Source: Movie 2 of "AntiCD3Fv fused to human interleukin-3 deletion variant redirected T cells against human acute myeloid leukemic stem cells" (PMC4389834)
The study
The authors built two fusion proteins, antiCD3Fv-⊿IL3 and a disulfide-stabilized form, ds-antiCD3Fv-⊿IL3. Each is designed to bind CD3 on T cells and, through a shortened interleukin-3, CD123 on acute myeloid leukemia cells. They test binding, stability and activity in culture and in mice.

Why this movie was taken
It follows live human KG1a leukemia cells (CD123-positive) cultured with IL2 pre-activated human T cells and ds-antiCD3Fv-⊿IL3. Larger cells are KG1a, smaller cells are T cells. Images are greyscale, from a Nikon Ti-e cell-imaging system, one panel; no fluorescent marker is described. Conditions are given for the companion movie and presumably apply here: 5,000 KG1a cells per well of a 96-well plate, 25 T cells per KG1a cell, 500 ng/mL protein, one picture per field every 1 h, played at about 500 ms per frame. The file's frame count does not clearly fit hourly images, so the real interval is unsure. Total duration and scale are not given.

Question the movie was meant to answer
How do the larger and smaller cells behave over time, alone and relative to each other, with this protein present?

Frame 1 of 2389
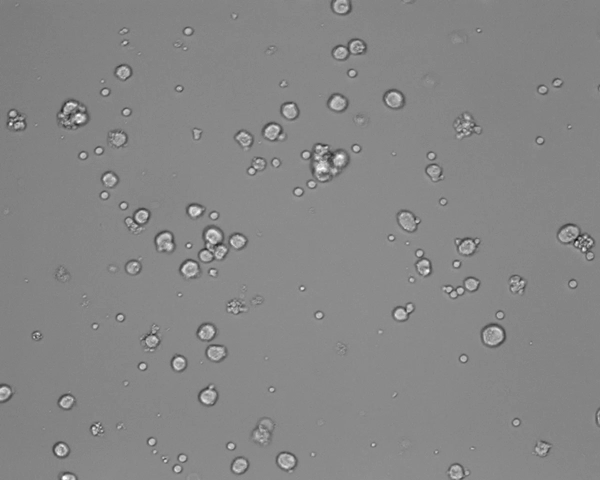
This culture pairs KG1a leukemia cells, which carry the IL-3 receptor chain CD123, with IL-2-activated human T cells, and a protein meant to hold them together: its antibody end binds CD3 on the T cell and its shortened IL-3 binds CD123. In other CD3-engaging systems, such bridging clusters the T-cell receptor complex without the usual antigen recognition, and the T cell then releases perforin and granzymes into the contact, driving the target into apoptosis. The movie tests whether contacts form, last and precede death here.

Most large KG1a cells are still round, smooth-edged and refractile, suggesting intact membranes. Many small cells, presumably T cells, lie alone, but several touch a larger cell, sometimes two on one target, and one tight cluster joins several cells. These contacts fit bridging, though chance settling or ordinary adhesion could also produce them. Some cells have already broken into grape-like clumps of blebs, and others are faint, low-contrast ghosts, so death was under way before this frame; its cause cannot be read from one image. Small cells are far fewer than the stated 25 per KG1a, so that ratio may not hold in this field, and some small bodies may be apoptotic fragments rather than T cells.

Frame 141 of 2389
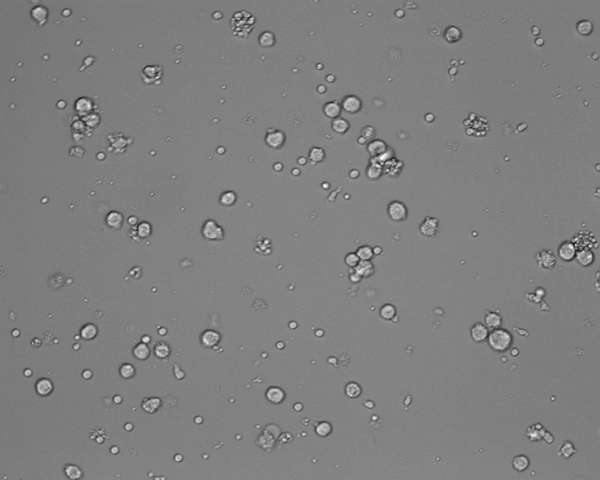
The leukemia cells are clustering, and some are dying within or beside those clusters. The largest KG1a cell, alone at the start, now has two round neighbours pressed against it. The pair at the far edge of the field, one smooth cell and one already fragmented, first gained two smooth KG1a-sized cells; in the next image one of these was a ragged mass of blebs, while the smooth cell next to it stayed round. In the central aggregate, one member has also become a grape-like mass of blebs while its neighbours stay smooth. Blebbing of this kind fits apoptosis, in which actomyosin contraction pushes out a membrane that caspases have freed from its cortex. Many partners are KG1a-sized, so ordinary adhesion or drift may contribute as well as CD3–CD123 bridging.

More small cells are now elongated, probably polarized, crawling T cells, which could search for targets. Several large cells with no visible partner are also blebbed, so either contact was brief or death had another cause. Each exposure is held for many frames, so attachments between images are unseen.

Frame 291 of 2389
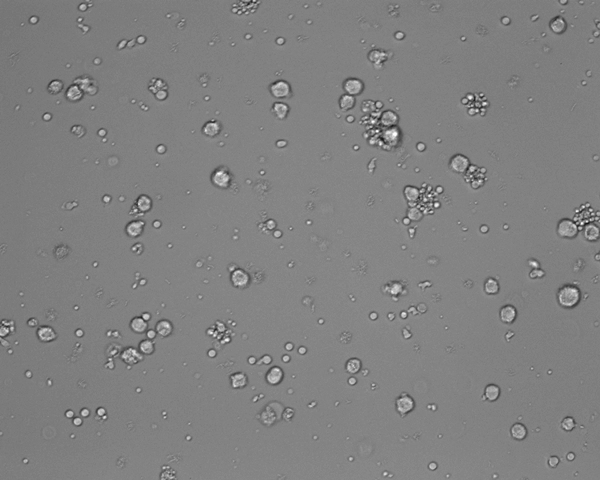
The leukemia cells are dying one by one, and contact matters in some cases but not all. The clearest case is a lone KG1a cell in the middle of the field: it was still round when several small cells gathered against it, then it collapsed into a ragged, shrunken remnant with small cells still nearby. That order fits killing by bridged T cells, though no marker shows which small bodies are T cells. In the compact cluster nearby, the member that was already lumpy at the last note has fragmented and its blebs have spread outward, while two neighbours stay rounded. The central aggregate has also broken up further into blebs.

The clustering I described around the largest KG1a cell did not last: its two neighbours came away one after the other, and all three remain unfragmented. Such contacts between large cells are probably weak and harmless. Smooth cells also persist beside a long-blebbed neighbour at the field's edge, so death is not simply spreading to adjacent cells.

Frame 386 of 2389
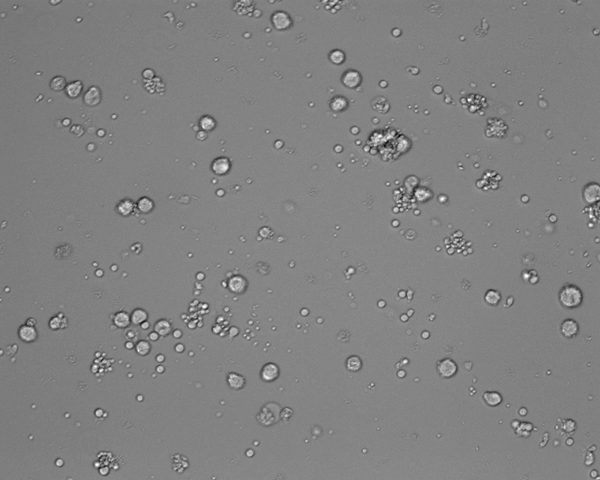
The leukemia cells keep dying individually. The clearest new death is a smooth KG1a cell that was pressed against an already blebbed neighbour: it became a mass of blebs itself, and the two remnants then drifted apart. In the central aggregate, one of the last two smooth members has also fragmented, leaving one rounded cell among the debris. This weakens my point about adjacent cells, but does not show death spreading: a T cell in the shared cluster could strike targets in turn, as cytotoxic T cells do elsewhere, and the intact large cell beside the blebs at the field's edge argues against simple spread.

Contact alone is not enough. A small, tapered cell, probably a polarized T cell, attached to one KG1a cell and now appears to lie just apart from it, yet the target is still round. It may have escaped a lethal hit, or death may be delayed. The largest KG1a cell also remains intact, so killing is uneven.

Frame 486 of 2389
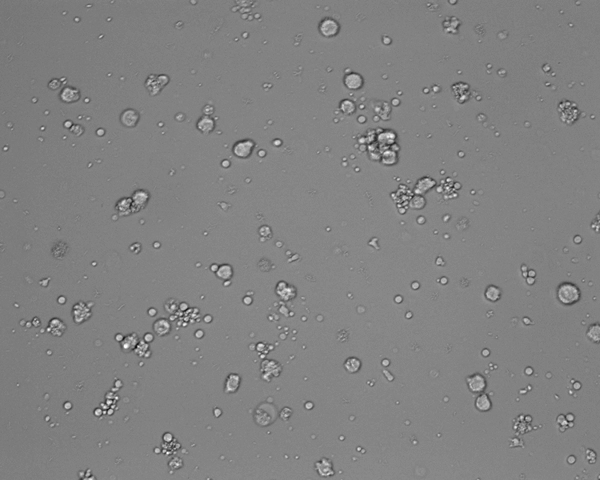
Several more KG1a cells have crossed into the final, blebbing phase of death, and they cross it abruptly. A smooth cell low in the field, with no large neighbour touching it, became a mass of blebs between one image and the next, after staying round through the earlier ones. In other apoptotic cells this fits a switch: once caspases are fully active they cleave ROCK1, and actomyosin contracts strongly (PMC8087448). The lethal signal could have arrived well before.

In a separate loose group of four KG1a cells low in the field, with small round cells between them, two members lengthened together and are now crumpled and blebbing while another stays round; there, deformation came before death. The touching pair followed a similar course, stretching before one cell fragmented. In the cluster that blebbed earlier, two unblebbed members persist, one now elongated. Another KG1a cell with small cells close by has lost its roundness without blebbing, perhaps an early stage or simply a change of shape. The largest KG1a cell remains intact.

A granular, already dying cell that began with a small pale dome on one side is now nearly enclosed by a thin, pale membrane balloon. That probably marks secondary necrosis, a lytic end distinct from breaking into blebs.

The central aggregate now shows several large smooth bodies, so my count of one survivor was probably too low, unless these are swollen blebs.

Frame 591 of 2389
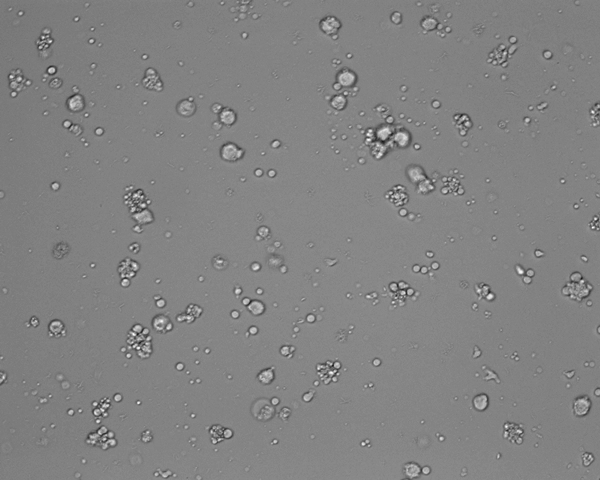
The largest KG1a cell has finally died, so its long survival reflected delay rather than lasting resistance. It was still round and smooth late in this interval, then in the very next image was a mass of blebs, and a smaller KG1a cell nearby broke up in the same step. That abruptness fits the caspase switch described earlier. Small round bodies now sit against the largest cell's remnant, but I saw no clear partner before it collapsed. They could be T cells that arrived between images, or simply large blebs.

Contact still does not predict timing. A KG1a cell with small cells attached has kept what appears to be a partner through its drift, yet remains round. In the touching pair, one cell is now fully fragmented while its neighbour is angular but unblebbed, so it may be stressed or dying.

The central aggregate has opened to show at least two large smooth bodies beside the blebs, which supports more than one survivor there.

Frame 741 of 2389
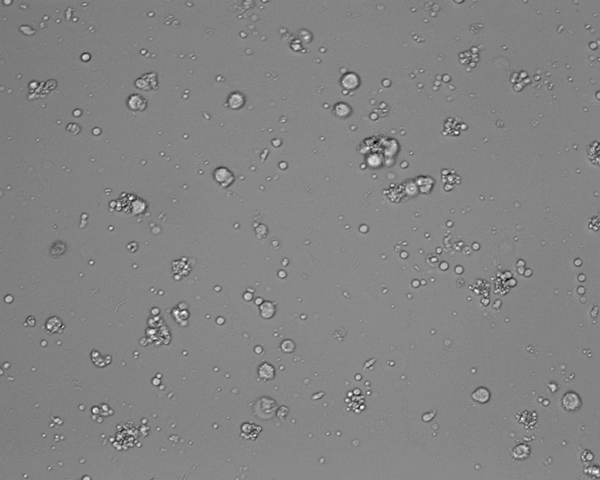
Several KG1a cells now show that losing a round shape need not mean dying. The angular survivor beside the blebbed remnant in the touching pair has rounded up again and remains attached. In the former four-cell cluster, two stretched members also became round, but by the next image one was lobed while the other stayed round. Such reversals suggest that these cells retain working cortical actomyosin and probably crawl or tug at contacts, so I was too quick to read angular shape as possible early death.

Contact with small cells remains non-lethal for some targets: the KG1a cell with small partners has lengthened and shortened, yet has not broken into blebs. If the partners are T cells, their synapses may be weak or their hits sublethal.

Death probably continues elsewhere. The smooth cell beside a large fragmented clump can no longer be found there, although drift makes its fate uncertain. In the central aggregate, the two smooth bodies persisted, then shifted abruptly; one remains clearly round against the fragments.

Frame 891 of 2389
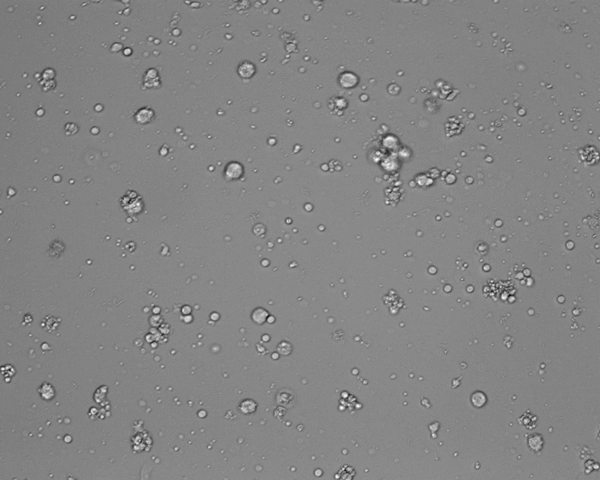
KG1a death continues cell by cell. One member of a nearby large pair was smooth, turned slightly angular, and in the next image was a ring of blebs around a bright core, while its larger neighbour stayed round. Shape change is therefore an ambiguous sign: here it came just before execution, whereas the earlier cells rounded up again. A rough-surfaced cell lying alone has also broken into dispersed blebs.

The KG1a cell with small partners remains round, but its contacts have changed: the two on one side are gone, and one small body now touches another side. If these are T cells, the target has survived repeated or exchanged contacts, perhaps because the synapses do not mature or the granule delivery is sublethal.

In the former four-cell cluster, the blebbed remnant has separated, and the remaining large body is lengthened and lobed among smaller bodies, so its survival is doubtful. The central aggregate rearranged into several stacked, rounded bodies, some out of focus, so I cannot count survivors there.

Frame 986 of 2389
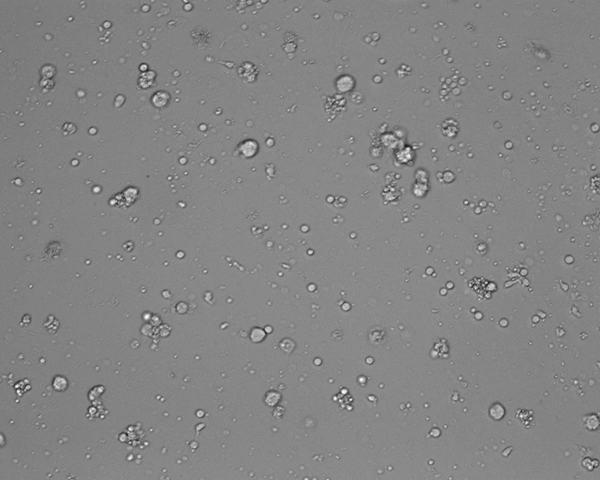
KG1a cells are still dying singly. A lone cell that was round at the last note was already a mass of blebs when next imaged, and only afterward did a small, tailed cell appear beside the remnant. If that is a T cell, its late arrival cannot explain this death; an earlier hit between images or another cause remains possible. The cell that was a ring of blebs has loosened into scattered fragments, yet its large neighbour is still round, again arguing against simple spread.

Shape change was reversible elsewhere: another solitary KG1a cell became angular and knobbly, then largely rounded up, keeping a small projection on one side. The KG1a cell with a small partner also survives, the contact still present.

Near a long-fragmented clump, small bodies are now thin and elongated, probably polarized T cells, since apoptotic fragments would not be expected to take that form. The central aggregate compacted, then opened again; one rough, highly refractile body suggests a dying member, but overlap leaves its fate uncertain.

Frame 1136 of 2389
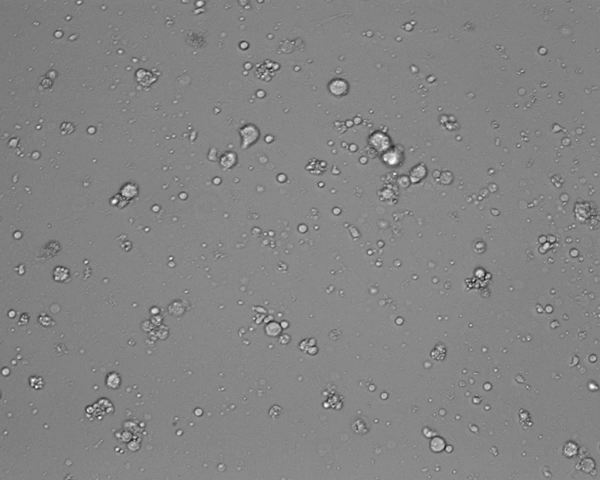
Surviving KG1a cells are still motile and deformable while others keep breaking up. A KG1a cell that stayed round through most of the interval became a teardrop in a single image step, its tail pointing toward another large cell. That tail is probably a uropod or an adhesion under tension, which needs working actomyosin, so I would not read it as death.

Small cells are gathering on intact targets. The KG1a cell with long-standing contacts turned angular, then rounded again, and now has two small round bodies on it and elongated cells close by. Another smooth KG1a cell first had a tailed small cell attached, probably a polarized T cell, and is now flanked by two small bodies. These contacts fit CD3–CD123 bridging, but neither target has fragmented.

The lobed cell low in the field is now a mass of blebs, whereas the large cell beside the fragmented ring outlasted its neighbour, whose remains drifted off. The central aggregate has resolved into two large rounded bodies, weakening my suggestion that a member was dying.

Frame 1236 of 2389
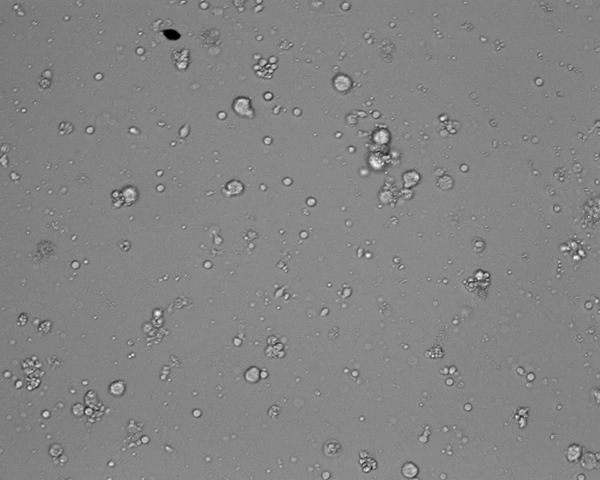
The KG1a survivors are mainly changing shape and exchanging small partners, and death is slow. The teardrop cell, if I have followed it through the drift, rounded up with two or three small bodies pressed against one side. It then lost them and now has an indented outline with a short projection. That supports working actomyosin rather than dying. If those bodies were T cells, they engaged only briefly, without a visible lethal effect so far.

Contacts also loosen without killing. The KG1a cell with long-standing contacts is down to one small round partner and stays round, and the target that was flanked by two small bodies has lost both and is still smooth. The survivor of the touching pair stays round beside a tight knot of small bodies, but that knot occupies the place of its fragmented neighbour, so it is probably old apoptotic remains, perhaps with T cells among them. Small angular bodies gathered around the two large cells of the central aggregate, which then moved apart with some still between and around them; both remain rounded. Such crowding would suit CD3–CD123 bridging, but debris could stick there too.

One large cell near the upper edge has gone from lumpy to a short stack of lobes, which could be blebbing or another change of shape.

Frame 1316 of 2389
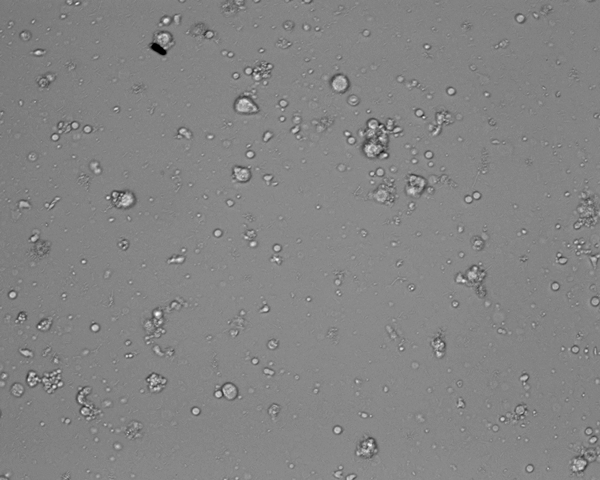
The central aggregate has probably lost one of its surviving KG1a cells. The two large cells came back together in a ragged mass, and in the next image the upper one had given way to a stack of small bodies above one bright, rough body. This fits apoptotic fragmentation after small cells crowded there, but overlap could hide an intact cell, and no marker identifies the killer.

Elsewhere survivors keep remodelling. The former teardrop cell filled out, then tapered again, which implies a still-active cortex. A neighbour rounded up, then became lumpy on one side, where blebs and small attached cells look alike. One KG1a cell has held its single small partner through a drift without visible damage, so contact there is lasting but not yet lethal. The lobed cell near the upper edge, if it is the same cell, has become a rounded body lying against a dark particle.

Low in the field, a smooth cell beside old blebs is gone and the blebbed mass looks larger, so it may have fragmented.

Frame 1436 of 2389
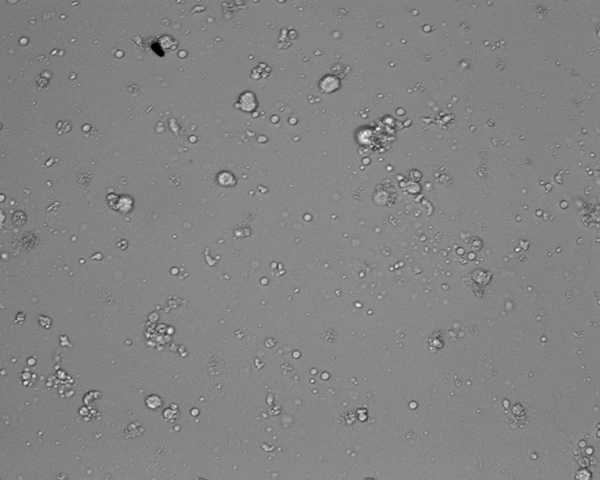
One KG1a cell below the central aggregate changed form sharply, while nearby survivors keep remodelling. This large, lumpy cell, which has a small round body attached, first lengthened; in the next image a shorter, smooth-edged oblong body lies in its place, with the round body still on it, small bodies at one side and a curved trail leading away. That could be contraction with the start of apoptotic fragmentation, but it equally fits a contracted living cell with T cells around it, because the main body has not broken into blebs. Low in the field, an older blebbed mass has loosened into scattered debris.

Other survivors are clearer. The former teardrop cell became angular, with lobes at its ends, then rounded up with small bodies on one side, again implying a working cortex. The neighbour that looked lumpy has regained a mostly smooth outline, so those lumps were attached cells or reversible protrusions rather than terminal blebs.

In the central aggregate, a bright, rounded body now stands out beside the debris, so the lower cell probably survives. The KG1a cell that had a single small partner drifted on and then carried one on each side, still round, but I cannot follow it securely afterward.

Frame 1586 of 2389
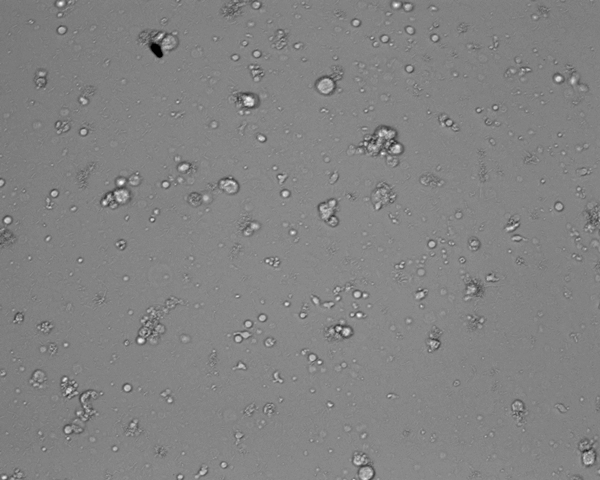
The former teardrop cell appears to have died after many images of reversible shape change and passing contacts. Beside the smooth, round survivor in the upper field, it stayed lumpy, then became an elongated stack with a bright, smooth oval body at one end; in the next image that bright body remained, smaller across than a round KG1a cell, with a ragged, granular mass at its side. That order fits attack by an attached cell followed by collapse of the target. The bright body could be that attacker, perhaps an enlarged activated T cell, or the dying cell's own contracted core. Its long survival fits a target that withstood earlier contacts, but nothing here reports hits or damage.

Other large cells tolerate contact so far. One gained a round small partner, became slightly bumpy, then lost the partner and stayed largely rounded. The lumpy cell with its attached round body and trail of pieces has left its place below the aggregate. A KG1a-sized cell carrying a similar round body appeared nearby in the same step, so it probably moved rather than broke up; it has since turned angular and lobed. The smooth upper survivor barely changed.

The central aggregate compacted and now shows rounded bodies among rough debris. The bright body I took as a survivor is no longer distinguishable, so its survival is uncertain.

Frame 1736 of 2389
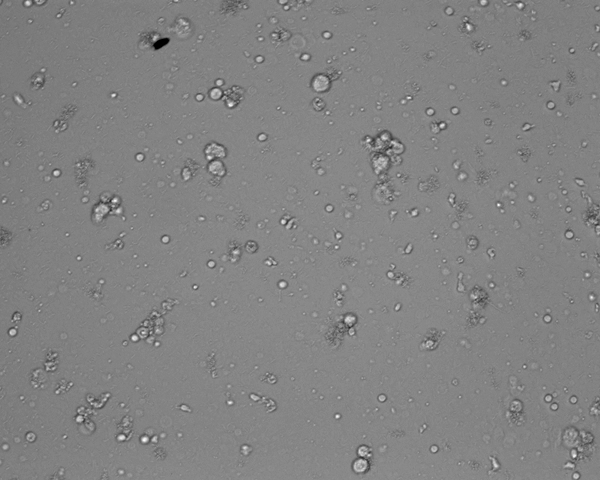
Some KG1a cells now seem to be losing membrane integrity rather than blebbing. In the upper corner beside the dark particle, and near the opposite lower edge, large cells that were bright and sharply outlined are now pale and grainy, with a thin, rounded edge, if they are the same cells. Falling refractility with swelling fits lysis, either directly through perforin pores or as secondary necrosis, although a focus difference could contribute.

The former teardrop cell has become a loose, granular mass, supporting its death. The bright body beside it has stayed smooth and round without changing size as the granular mass loosened, and it has shifted along its edge. This favours a separate living cell, present before the collapse was complete, over a contracted core. It could be the attacker, though no label shows that.

Survivors keep making contacts. One rounded KG1a cell became oval, then appeared pressed against a lobed partner of similar size; a joining neighbour seems likelier than division, which should give smaller daughters. The lobed cell below the central aggregate probably rounded up before I lost it, while the aggregate gained a large, bumpy body, possibly that cell. The smooth upper survivor remains intact.

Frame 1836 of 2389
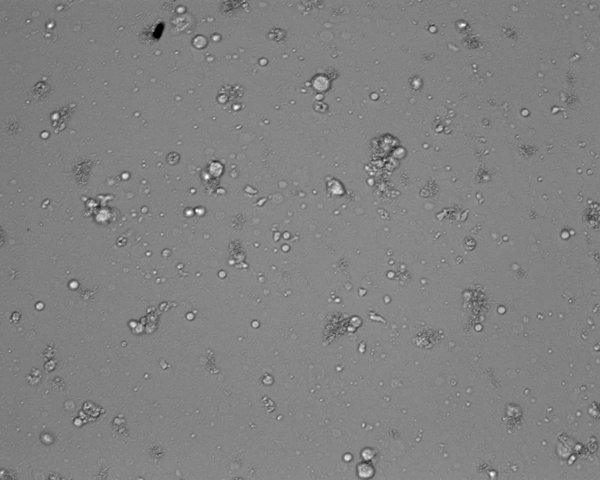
The central aggregate has lost the large, bumpy body below it, by death or by departure. It stayed recognizable through the first image after the last note, then gave way in the next to small pieces strung below a rough upper body. Apoptotic fragmentation fits, but in the same step an intact, angular KG1a-sized cell appeared a short way off, which could be this cell having pulled free.

The pale cell near the lower edge keeps a swollen, rounded outline, now with an angular fragment overlapping it, and small bright cells lie against it. The pale cell by the dark particle has also shown a thin, balloon-like edge around granular contents. Such ballooning favours lost membrane control over a focus difference.

The lobed and rounded KG1a pair separated, supporting a transient meeting rather than division. The rounded member survives with a small bright body against it. The lobed one carried two small bodies, then disappeared from that spot; it is the other candidate for the angular cell.

Small cells also engage the long-lived survivor of the touching pair, on the opposite side: one sent out a stalked knob, then became forked. That is probably polarized T-cell behaviour. The smooth upper survivor and the lower pair remain round, so killing is still uneven.

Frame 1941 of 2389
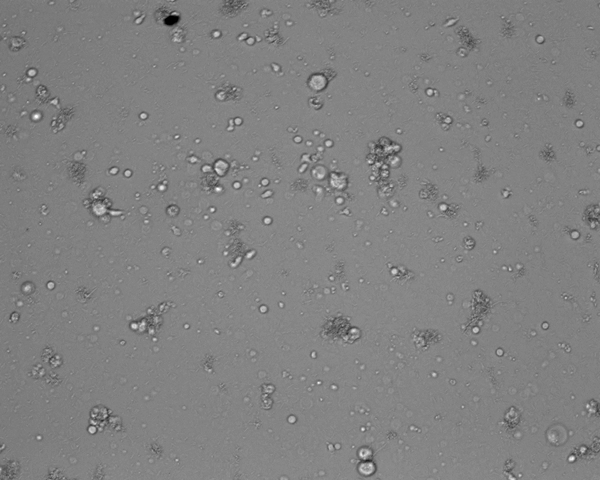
Small cells are converging on intact KG1a cells, but so far the targets deform rather than fragment. The rounded member of the separated pair had an elongated small body pressed against it, then became angular with a small cell on one side. Contact before deformation fits bridging, although earlier shape changes reversed. The angular cell near the aggregate, if correctly tracked, grew knobbly and is now squarish and rough. A pale, round cell lies beside it, with round, elongated and forked small cells crowding that one. On the opposite side, a small cell beside the touching-pair survivor now has a long, tapered projection, probably a polarized T cell.

The pale cell near the lower edge is still a smooth, swollen disc; ballooning with low contrast suggests failing membrane control. The pale cell by the dark particle has probably shrunk to a grainy remnant.

The upper survivor and lower pair remain round.

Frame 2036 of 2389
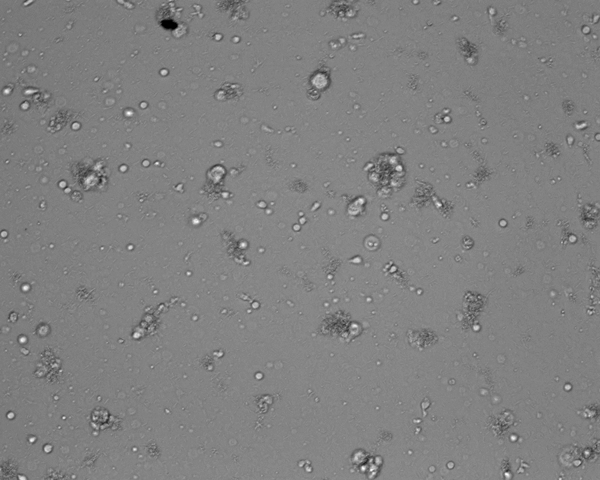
One of the lower pair of KG1a cells has probably died after its long survival. Both members were round at the last note; one then turned ragged, and in the next image the pair had become one rounded body beside a bunch of bright lobes. Apoptotic blebbing fits best, though attached T cells could look similar. The touching-pair survivor has lost the tapered small cell and come to rest against a patch of old, dark debris with bright bodies around it. Its outline is rough, but a bright central body remains, so it is not clearly dead.

The small cells crowding the squarish KG1a cell and its pale neighbour mostly dispersed, so those contacts were transient. The squarish cell, if correctly tracked, is now lobed but not fragmented. The pale one moved away, staying round and thin-edged with two compact bodies inside, possibly condensed nuclear fragments or vacuoles, so its viability is doubtful.

The angular KG1a cell lengthened, then partly rounded above old debris, another reversal. The central aggregate drew into a compact ball with bright bodies around a granular core, suggesting cells still pulling on remains. The upper survivor stays round with a smaller body now touching it.

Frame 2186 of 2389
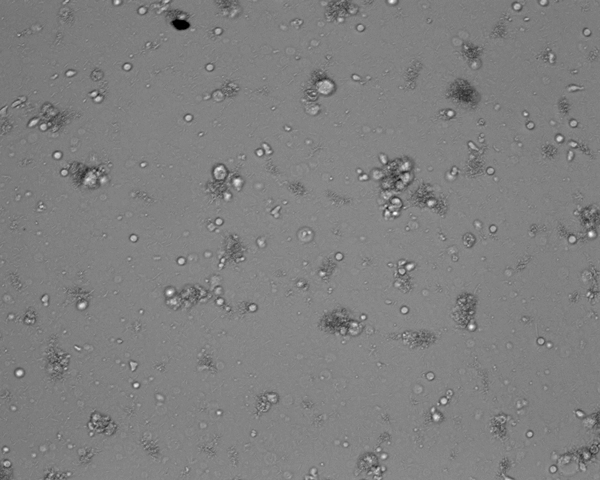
The squarish KG1a cell has probably met its attackers at the central aggregate. Lobed but whole at the last note, it came to lie against the aggregate as a ragged, bright-lobed mass, then in the next image appeared as a rounded body fringed by small bright ones, if it is the same cell. Attached T cells and apoptotic blebs would both give that fringe, so I would call it engaged and probably dying. Elongated small cells now project from the aggregate, which has loosened again; their shape fits polarized T cells working at its surface rather than inert fragments.

The touching-pair survivor showed a clear round body again beside its debris patch, with small bright cells against it, but its edge is now blurring. In the lower pair, the remaining rounded member looks granular, with bright bodies against it, so it may be failing too. The pale cell with two compact inclusions keeps a smooth, thin edge, arguing against imminent breakup but not proving viability.

A dense, dark clump of granular debris appeared in one step on formerly empty ground, so it settled or drifted in already formed; not all such clumps come from cells that died on the spot.

The upper survivor stays smooth despite small bodies touching it, and the formerly angular KG1a cell is still rounded, with a small bright cell now close beside it. Killing remains uneven and slow.

